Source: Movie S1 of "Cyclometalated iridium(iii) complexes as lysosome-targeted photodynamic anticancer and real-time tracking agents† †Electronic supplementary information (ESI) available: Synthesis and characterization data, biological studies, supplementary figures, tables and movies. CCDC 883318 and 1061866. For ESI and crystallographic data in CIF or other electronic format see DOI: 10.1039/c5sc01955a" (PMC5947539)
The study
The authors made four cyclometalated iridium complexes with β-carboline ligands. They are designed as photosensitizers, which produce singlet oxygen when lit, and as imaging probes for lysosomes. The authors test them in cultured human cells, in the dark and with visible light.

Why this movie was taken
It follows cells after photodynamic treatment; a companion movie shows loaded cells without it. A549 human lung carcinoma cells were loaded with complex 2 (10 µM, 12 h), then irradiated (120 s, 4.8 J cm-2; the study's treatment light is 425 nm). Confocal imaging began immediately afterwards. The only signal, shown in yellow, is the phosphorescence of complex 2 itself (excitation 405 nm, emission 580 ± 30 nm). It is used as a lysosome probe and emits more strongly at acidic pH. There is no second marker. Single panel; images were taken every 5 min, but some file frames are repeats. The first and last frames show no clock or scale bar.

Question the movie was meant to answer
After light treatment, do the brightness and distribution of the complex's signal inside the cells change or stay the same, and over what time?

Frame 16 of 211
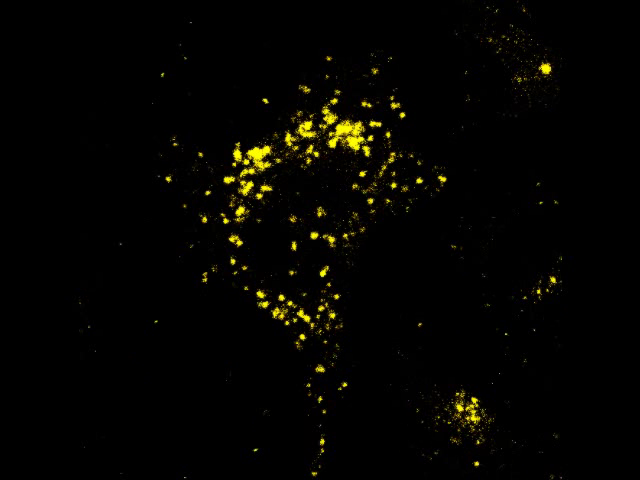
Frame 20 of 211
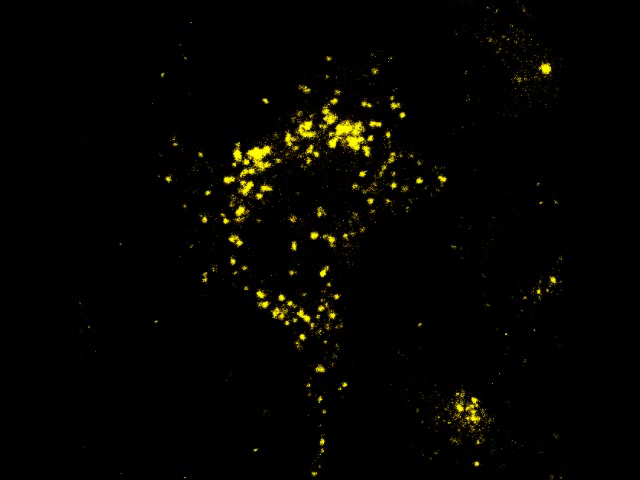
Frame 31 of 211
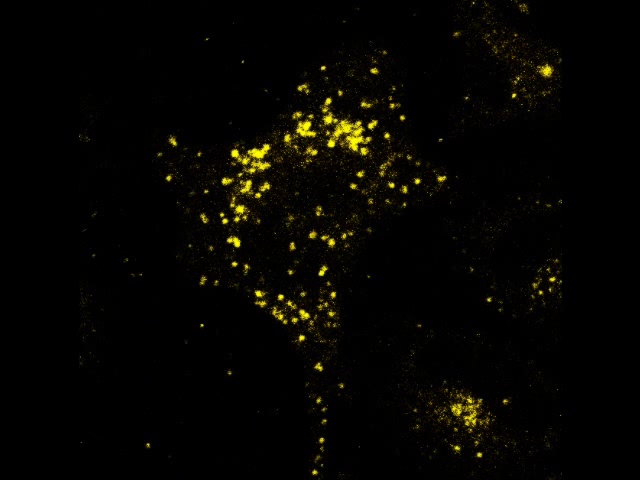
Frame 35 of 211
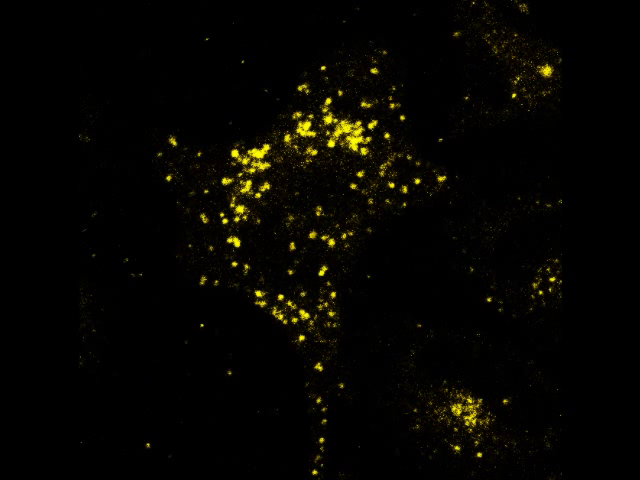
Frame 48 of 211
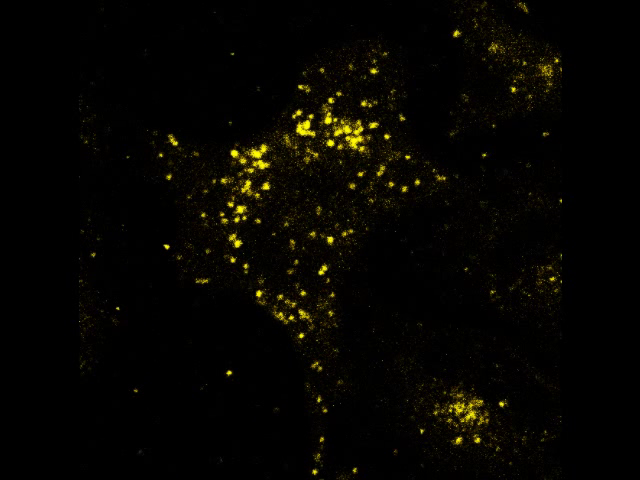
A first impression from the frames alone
The cytosolic haze starts in one scan step in all visible cells, and the neighbours' total signal rises. Between the images at about 5 and 10 min, a grainy cytosolic signal from complex 2 appears in the central cell and strengthens in the neighbours, while gaps between cells stay dark (seen). Because the complex emits less at neutral pH (background), simple escape should lower total emission, yet the notes record a rise in the neighbours. Inference: packed complex may quench itself inside lysosomes and brighten when diluted, or bind cytosolic protein or membrane and brighten there. The delay after the light dose would suggest slow chain oxidation of membrane lipid rather than direct photodamage. A focus or detector-offset change could reveal dim signal that had been cut off.

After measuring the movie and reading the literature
Glowing drug leaks into cytosol after light treatment
In one field of four cells, a glowing iridium drug held in lysosomes appears as a haze through the cytosol within about 10 minutes of a light treatment; the sharp start and the brighter neighbouring cells may largely come from dim signal being cut to black in the earliest images.

Missing tests come first. There are no raw data, detector log, z-stack, lifetime data or leakage marker, so why the signal rises cannot be settled from this one treated movie.

A549 cells store complex 2 in lysosomes. After the light dose, the bright points lose intensity and a grainy glow fills the cytosol. The first reader saw this start at one scan in all visible cells, with neighbours gaining total signal.

Both points hold in the displayed pixels. Thirteen scans cover 60 min. Between 5 and 10 min, haze away from puncta rises in 4 of 4 cells: about four-fold in the central cell and four- to eight-fold in the neighbours. Of two cell-free gaps, one stays flat and one rises by only 0.07 grey. Totals rise 1.6 to 2.0 times in 3 of 3 neighbours. The unlit movie shows at most 0.19 grey, although planted 10-min haze would have been detected even with 12 grey levels removed.

The sharpness is less secure. Haze grows about two-fold more by 30 min, so this is the steepest part of a longer rise. Dark pixels are cut to zero. Taking about 6 grey off the 10-min image reproduces the 5-min haze in 3 of 4 cells, and 6-8 off removes most of the neighbours' gain. Against this, a simple rescaling fits the means as well, the clip overpredicts bright grains, and an equal clip in both scans leaves a 1.4-1.7-fold rise. An offset change is therefore possible, not shown.

Dequenching or binding is also untested. The paper's pH series shows strong dimming at neutral pH. After 10 min, only 1 of 3 neighbours, the top-right cell, keeps a rise that survives clipping (1.4-1.5 times by 30 min), and its punctum count jumped from 11 to 20, so focus may have moved there. The delay cannot single out lipid oxidation: sampling is 5 min, and bright central puncta already fall from 102 to 92 before the haze.

The main event is in the source paper: phosphorescence dims and becomes diffuse over 1 h after light and not without it. Fig. 10A shows faint haze by 10 min, and Fig. 9 supports lysosomal leakage at another dose. The nearest independent paper, PMC10788912, shows LysoTracker becoming diffuse within 15 min in iridium-treated cells. Acridine orange leaks with rising cytosolic green signal. What remains is one movie's onset timing, a caution about display clipping, and a weak lead on brightening.

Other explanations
1. Dequenching or brightening on binding. For: totals rise in 3 of 3 neighbours at 5-10 min. After that, where no clip change is needed, only 1 of 3 is solid: top-right 1.42x from 10 to 30 min (CI 1.18-1.78; kept with a 6-grey clip, 1.48x). Bottom-right is 1.16x (CI 1.02-1.40) but 1.05x with the clip; right is 1.18x (CI 0.89-1.76) and 0.91x with it. By 60 min only top-right stays above its 10-min total. Against: the complex dims at neutral pH (cells: about 0.09 at pH 7.4, relative to 1 at pH 5); the top-right cell is also where focus is most doubtful. About 10% as main cause.
2. Offset, gain or detector change making the whole haze. For: synchrony in 4 of 4 cells. Against: continued growth to 30 min, falling bright puncta, clean unlit movie. About 10%.
3. Focus change. For: top-right puncta (threshold 30) 11 to 20 at that scan. Against: central puncta 125 to 131, fine-detail fraction 0.096 to 0.087, about 1 px shift. About 10% as main cause overall; plausible for the top-right gain.
4. Slow lipid chain oxidation as the reason for delay. Untested at 5-min sampling. A line back from 10-30 min predicts 1.7-2.8 grey at 5 min (seen 0.3-1.0); a few grey of clipping could hide that. Bright central puncta already fall 102 to 92 between 0 and 5 min, which speaks against a silent delay.
5. The 405 nm imaging laser. The unlit movie has similar scans and no haze; a different cell.

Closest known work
PMC5947539 (source, opened): same movie; reports diffusion and dimming within 1 h, not the onset scan or neighbour totals.
PMC10788912 (passages opened): nearest independent result. After light, in cells with Ir(III) photosensitizers, LysoTracker goes from puncta at 0 min to diffuse cytosol by 15 min, not in untreated cells. Same event and timescale; a separate dye rather than the complex's own emission.
PMC10459729 (passages opened): acridine orange photo-oxidation; leak in 40-120 s with rising green cytosolic signal. Same kind of brightening; different dye.
PMC4685267 (passages opened): endosomes rupture seconds to minutes after light, 74% of 204 within 90 s. Known delay; different cargo.
PMC7793540 (passages opened): review of photoinduced escape.
PMC5248616 and PMC11475320, passages opened: light-activated lysosomal agents; no haze time course in the passages read.
Left as new: only the measured onset and neighbour totals of this one movie.

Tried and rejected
Pure global gain and offset fit of scans 2 and 3: gain 1.0, offset 4.5, mid-bright pixels fit poorly. Tracked-punctum brightness as offset gauge: too noisy. Grain brightness: ambiguous after compression. Colour ratio: changes with brightness, not used. Codec settling: repeats within a scan are stable at the 10-min step. Early saturation as cause of the rise: capping all scans at 150 leaves neighbour rises at 1.7-2.1x. My earlier '16-42% further rise in the neighbours' is withdrawn as a general claim: 1 of 3 is robust. Dequenching search returned nothing specific.

